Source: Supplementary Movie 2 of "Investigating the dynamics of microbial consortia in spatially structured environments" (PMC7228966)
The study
The authors build a microfluidic device that keeps two bacterial populations a set distance apart, linked only by diffusion, and test how distance affects signalling, gene circuits and growth.

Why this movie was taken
A gene circuit is split between two engineered E. coli strains that exchange diffusible quorum-sensing signals. The activator (CFP, shown cyan) is built to activate itself and the repressor; the repressor (YFP, shown yellow) is built to inhibit itself and the activator. CFP and YFP report circuit activity. Fluorescence is overlaid on phase contrast. The four panels show pairs of growth chambers (repressor left, activator right) 25, 50, 100 or 250 µm apart. The pillar lattice between them is the interaction channel, which passes molecules but blocks cells; its middle is cut out (white break) in the 100 and 250 µm panels. Medium with 1 mM IPTG, the inducer, enters at the red "Media Switch" mark (217 min). One frame per 7 min; clock in h:min, 00:00 to 18:40. Scale bar 5 µm.

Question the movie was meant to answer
How does reporter fluorescence in each strain behave over time, before and after induction, and does this depend on the distance between the strains?

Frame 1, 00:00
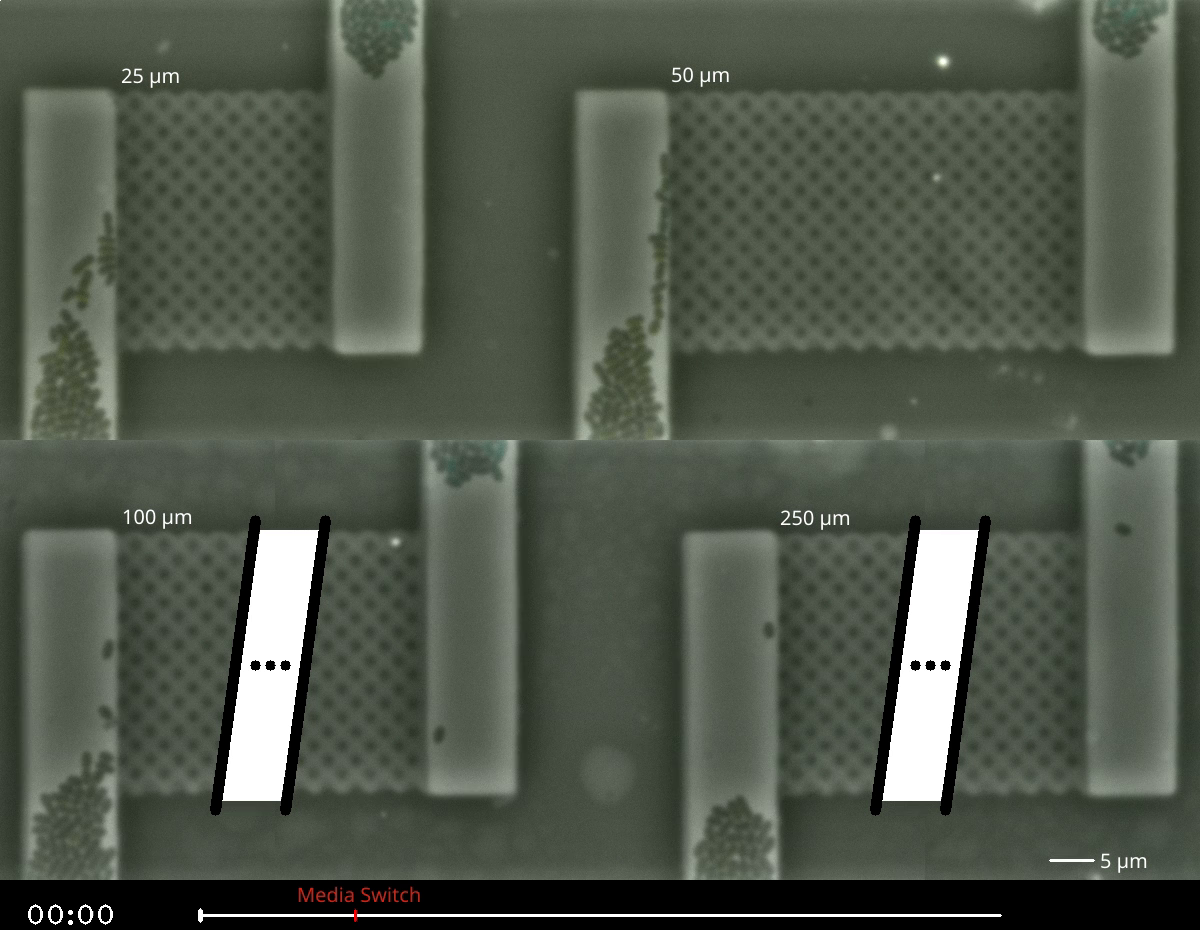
Two engineered *E. coli* strains share one gene circuit. Each carries part of it and communicates through small quorum-sensing molecules that cross membranes and diffuse through the pillar lattice, while the cells stay in their own chambers. The activator's signal should switch on promoters in both strains, and the repressor's should shut them down, giving linked positive and negative feedback. In a related two-strain consortium with CFP and YFP reporters, a LacI variant carries out repression in one strain and IPTG relieves it (PMC7374166), so here the inducer probably weakens repression and lets the circuit fire. Diffusion time grows roughly with distance squared: a small signal molecule probably crosses 25 µm in about a second but needs a minute or more for 250 µm, and its concentration may fall along the way. The four spacings test whether that delay and dilution uncouple the strains.

For now, without IPTG, the circuit is close to its uninduced baseline. Activator clusters show weak CFP, and repressor cells have at most a faint YFP tint, clearest at 25 and 50 µm. All populations are still small: packed groups occupy one end of each chamber, with files or single cells ahead of them and much empty space. Signal production is therefore probably low, and unequal cell numbers between panels could mimic a distance effect at this stage.

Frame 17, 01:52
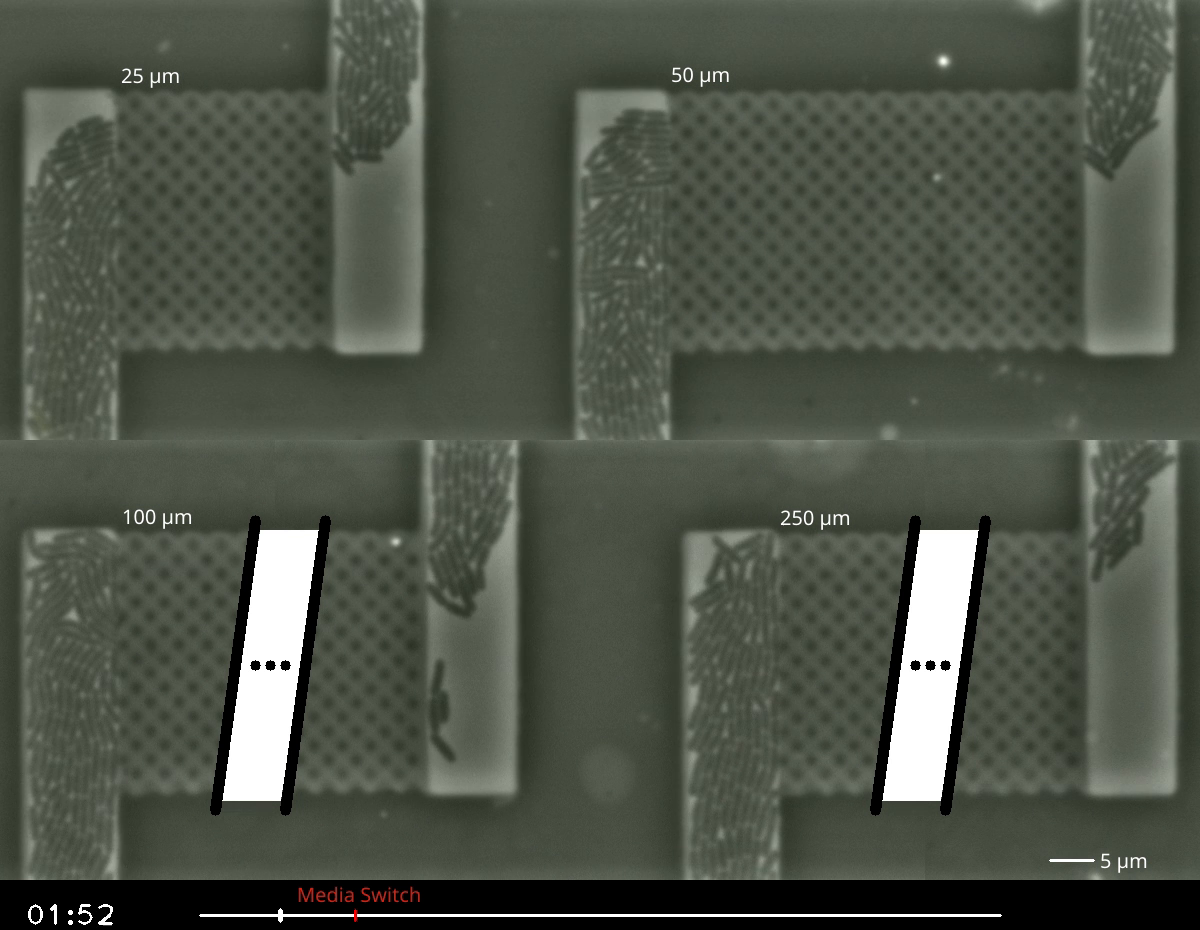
Both strains leave a growth lag and switch to rapid growth, and their starting fluorescence fades as they do. The short, stubby cells seen at loading resemble starved, stationary-phase *E. coli*. They lengthen slowly at first, and by about an hour they are long rods. A lone activator at 100 µm elongates, divides by about 01:17 and is a small chain of about four by 01:52. Repressors now nearly fill their chambers, while activators still leave much of theirs empty, so the strains' signal output is probably unbalanced.

CFP fades at all four spacings, lingering longest in a few activators at 100 µm; only a trace of YFP remains, mainly at 25 µm. Growth probably dilutes old reporter, perhaps with proteolysis, faster than the uninduced promoters replace it. Some early YFP tint was also in the background. My earlier "uninduced baseline" was therefore probably mostly carry-over from before loading; the darker state now is closer to that baseline, with no clear effect of distance.

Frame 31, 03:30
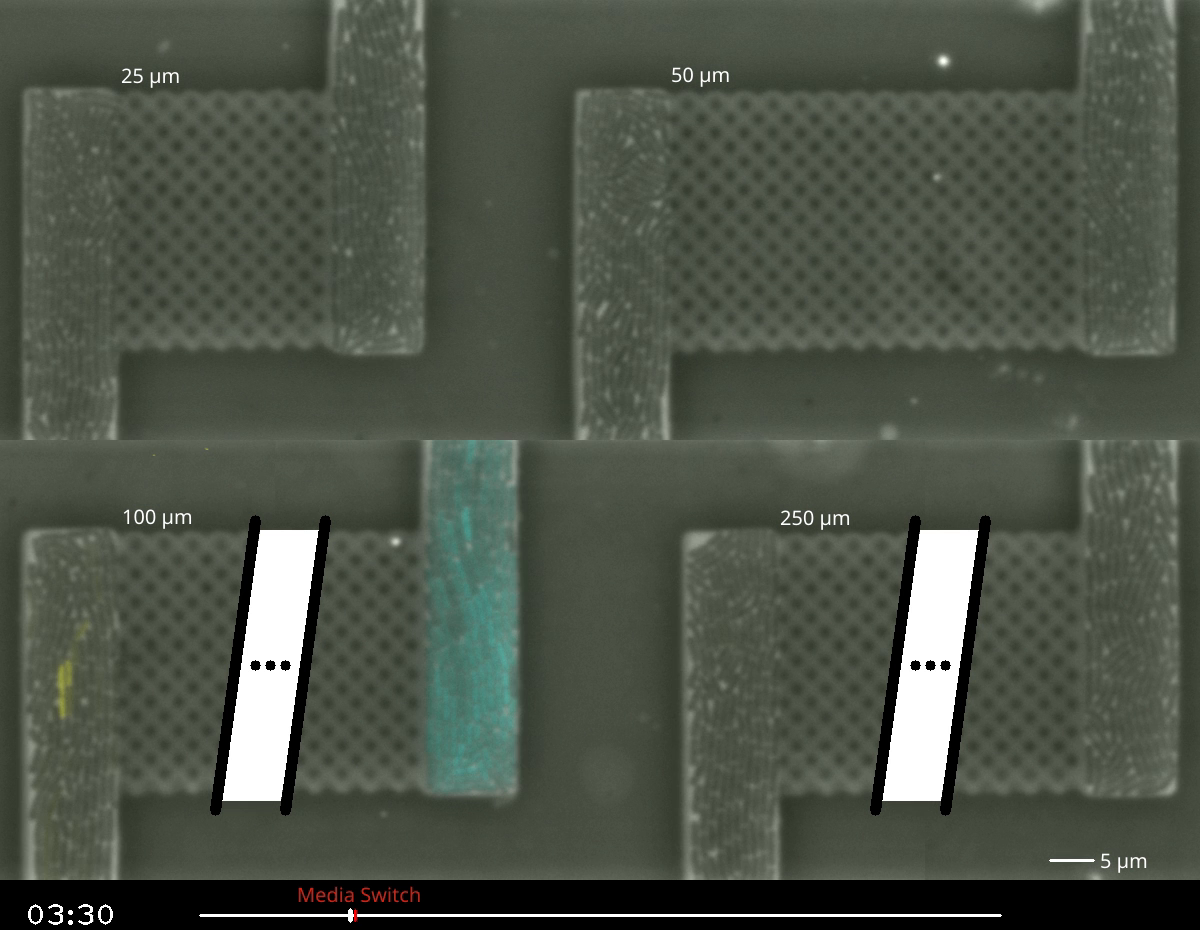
The circuit switches on first in the 100 µm pair, two frames (14 min) before the marked switch to IPTG. Growth and division pack the activators into their chamber there by about 02:55; the 25 and 50 µm activators follow by about 03:09, and the 250 µm ones last. CFP appears across the 100 µm chamber at 03:23 and is about three times stronger at 03:30, too fast for one bright lineage to have spread. Probably a dense population pushed its shared signal past a threshold and self-activation amplified it, although individual cells still differ in brightness.

Across the channel, a few neighbouring repressors light up with YFP in the same frame as the first CFP, with dimmer signal around them. The activator's signal has probably arrived, since it should cross 100 µm well within one frame, but a trigger acting on both strains at once would look the same. The bright cells may be related or simply quicker responders. The 25, 50 and 250 µm pairs stay dark, so distance alone does not set this order; early filling or weaker repression could. Full chambers at 25 and 50 µm show that crowding is not sufficient. Inducer arriving before the mark remains possible; otherwise, IPTG is not strictly required for firing.

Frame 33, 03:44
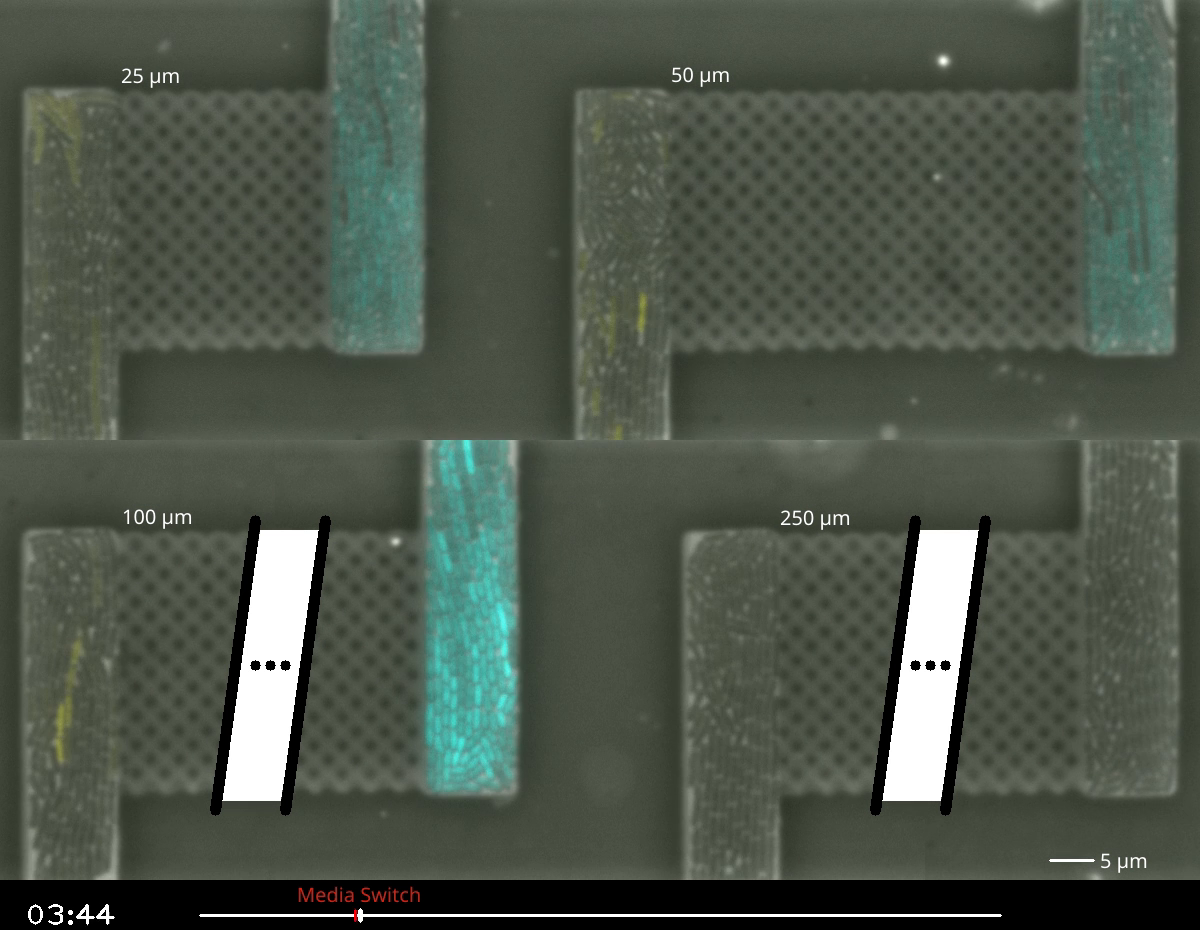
The circuit now fires in the 25 and 50 µm pairs too, while the 100 µm activators keep amplifying. CFP appears faintly through the 25 µm activators and more weakly at 50 µm at 03:37, then strengthens in both by 03:44. Such broad rises fit a signal shared by the population. Three chambers firing within minutes of one another suggests a common trigger, probably IPTG relieving repression, so my suggestion that IPTG may not be required is weaker: CFP takes minutes to be made and mature, and inducer may have arrived before the mark.

A few files of activators at 25 and 50 µm stay dark among glowing neighbours exposed to similar signal. They are probably related cells that inherited a slow or defective circuit, perhaps through plasmid loss.

Repressors at 25 and 50 µm gain patchy YFP with no visible lag behind CFP. At 100 µm, growth stretches the YFP-positive file, but it does not spread through the population, perhaps because self-inhibition limits it. The 250 µm activators remain dark, with at most a faint YFP tint opposite.

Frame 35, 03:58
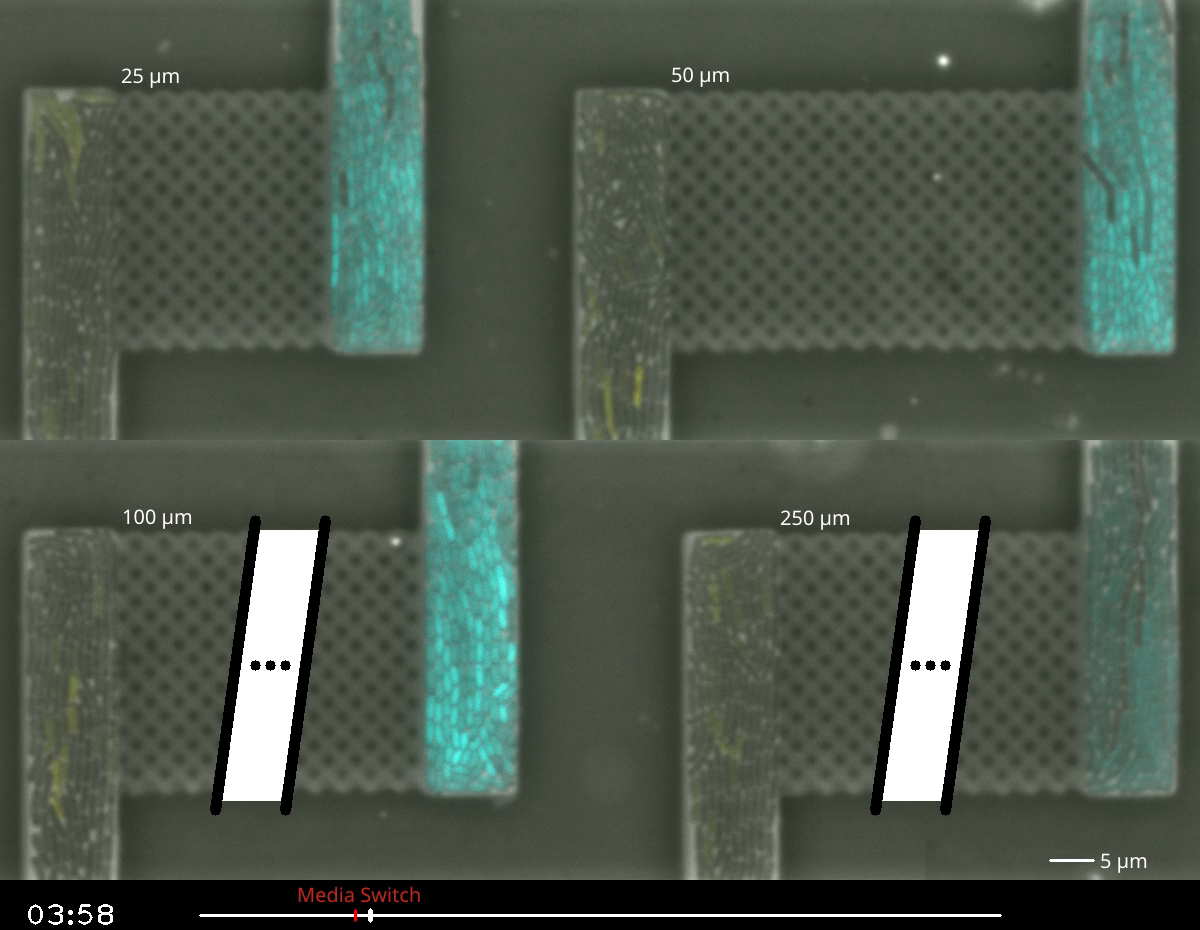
The circuit now fires in the last pair: the 250 µm activators show a trace of CFP at 03:51 and clear but weak CFP across the chamber by 03:58, about 14 min after the 25 and 50 µm pairs. The lag may reflect their later filling, and so later signal build-up. Distance is a less obvious cause, since a more remote repressor should inhibit them less. YFP patches appear in the repressors opposite within a frame or so, so 250 µm does not visibly block the response; IPTG relieving the repressors' self-inhibition could contribute.

At 25 and 50 µm, activators keep amplifying CFP, and cell-to-cell differences sharpen. The 100 µm activators stay brightest but change little, perhaps nearing a balance between synthesis and dilution. A dark file also stands out at 250 µm, while those at 25 and 50 µm are pushed toward the open end by growth.

YFP stays patchy. Growth carries bright 50 µm repressors outward, and the 100 µm file fades, consistent with dilution plus self-inhibition.

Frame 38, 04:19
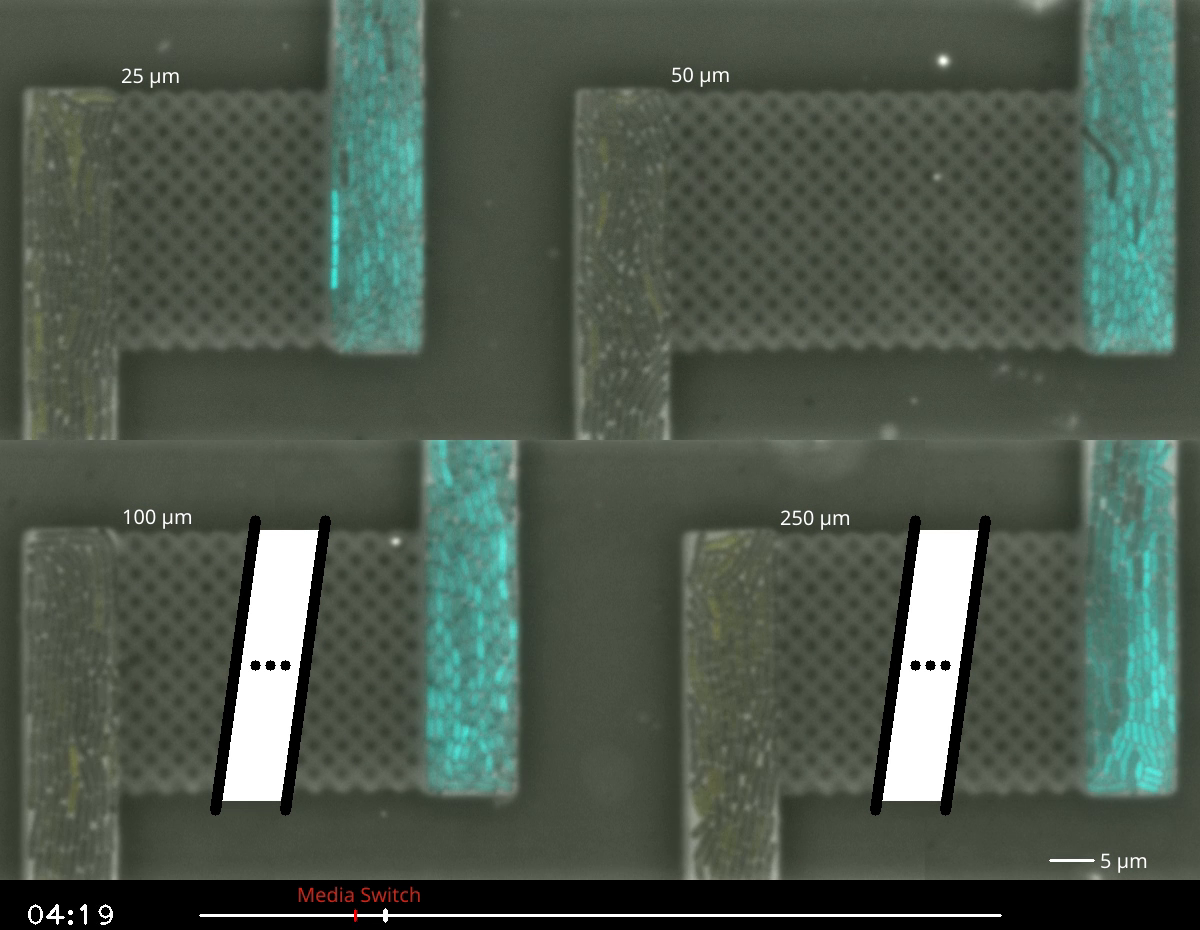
The 250 µm activators now amplify strongly while the earlier responders pass their peak, so the pairs run through similar phases at different times. At 250 µm, CFP rises at every step, but unevenly: related-looking files on the side away from the channel and at the closed end become bright, while those nearer the channel stay dim. That could reflect inherited differences in circuit dose or stronger repressor signal on the channel side. Growth clears most dark cells from the inner chamber toward the open end.

The 100 µm activators dim and become a mosaic of bright and faint cells, so the balance I proposed was not a lasting plateau. CFP also eases slightly at 25 and 50 µm. Returning repression is likely, with dilution by growth removing CFP. One 25 µm file along the channel wall instead brightens and lengthens, probably a lineage escaping repression or retaining more CFP.

Growth carries the brightest 50 µm repressors out and the 100 µm YFP file nearly vanishes, while weak YFP broadens at 250 µm.

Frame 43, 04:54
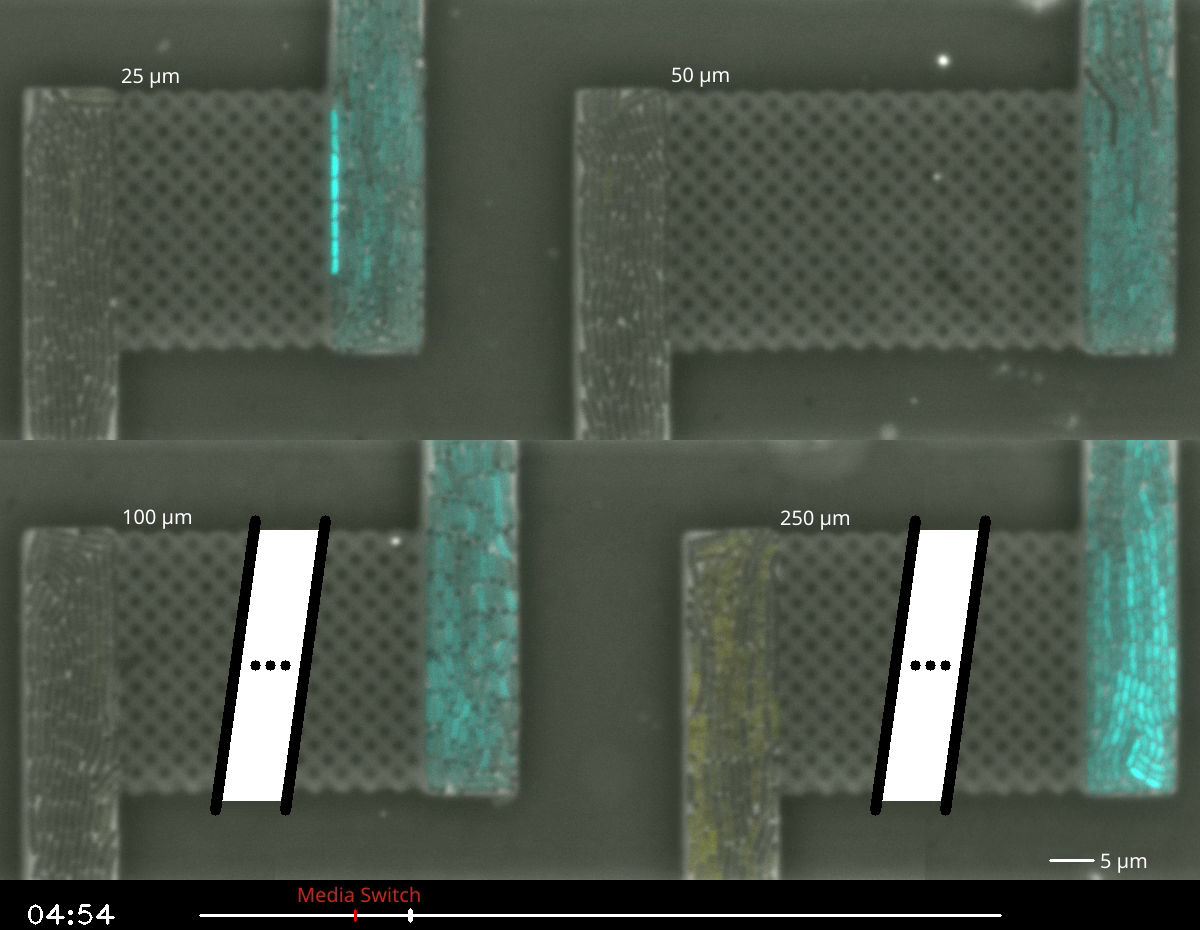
The 250 µm pair departs from the others: its two strains keep amplifying together, while both reporters fade in the shorter-distance pairs. Its activators still gain CFP about an hour after firing, and their dim channel-side cells now brighten too, weakening my idea of stronger repression there. YFP spreads through many repressors opposite. The other pairs peaked sooner after onset, so 250 µm no longer looks like just a delayed copy, as I suggested. Less repressor signal probably arrives across the longest gap, leaving self-activation less checked, though late filling and a single chamber remain confounders.

At 25 and 50 µm, CFP falls steadily and YFP almost disappears; 100 µm follows, with a brighter mosaic. Restored repression probably lowers synthesis while growth and perhaps proteolysis remove reporter. The paired decline fits falling activator signal reducing YFP, alongside repressor self-inhibition.

The 25 µm bright file lengthens about 1.7-fold without visible dimming, so its cells probably keep making CFP rather than merely retaining it.

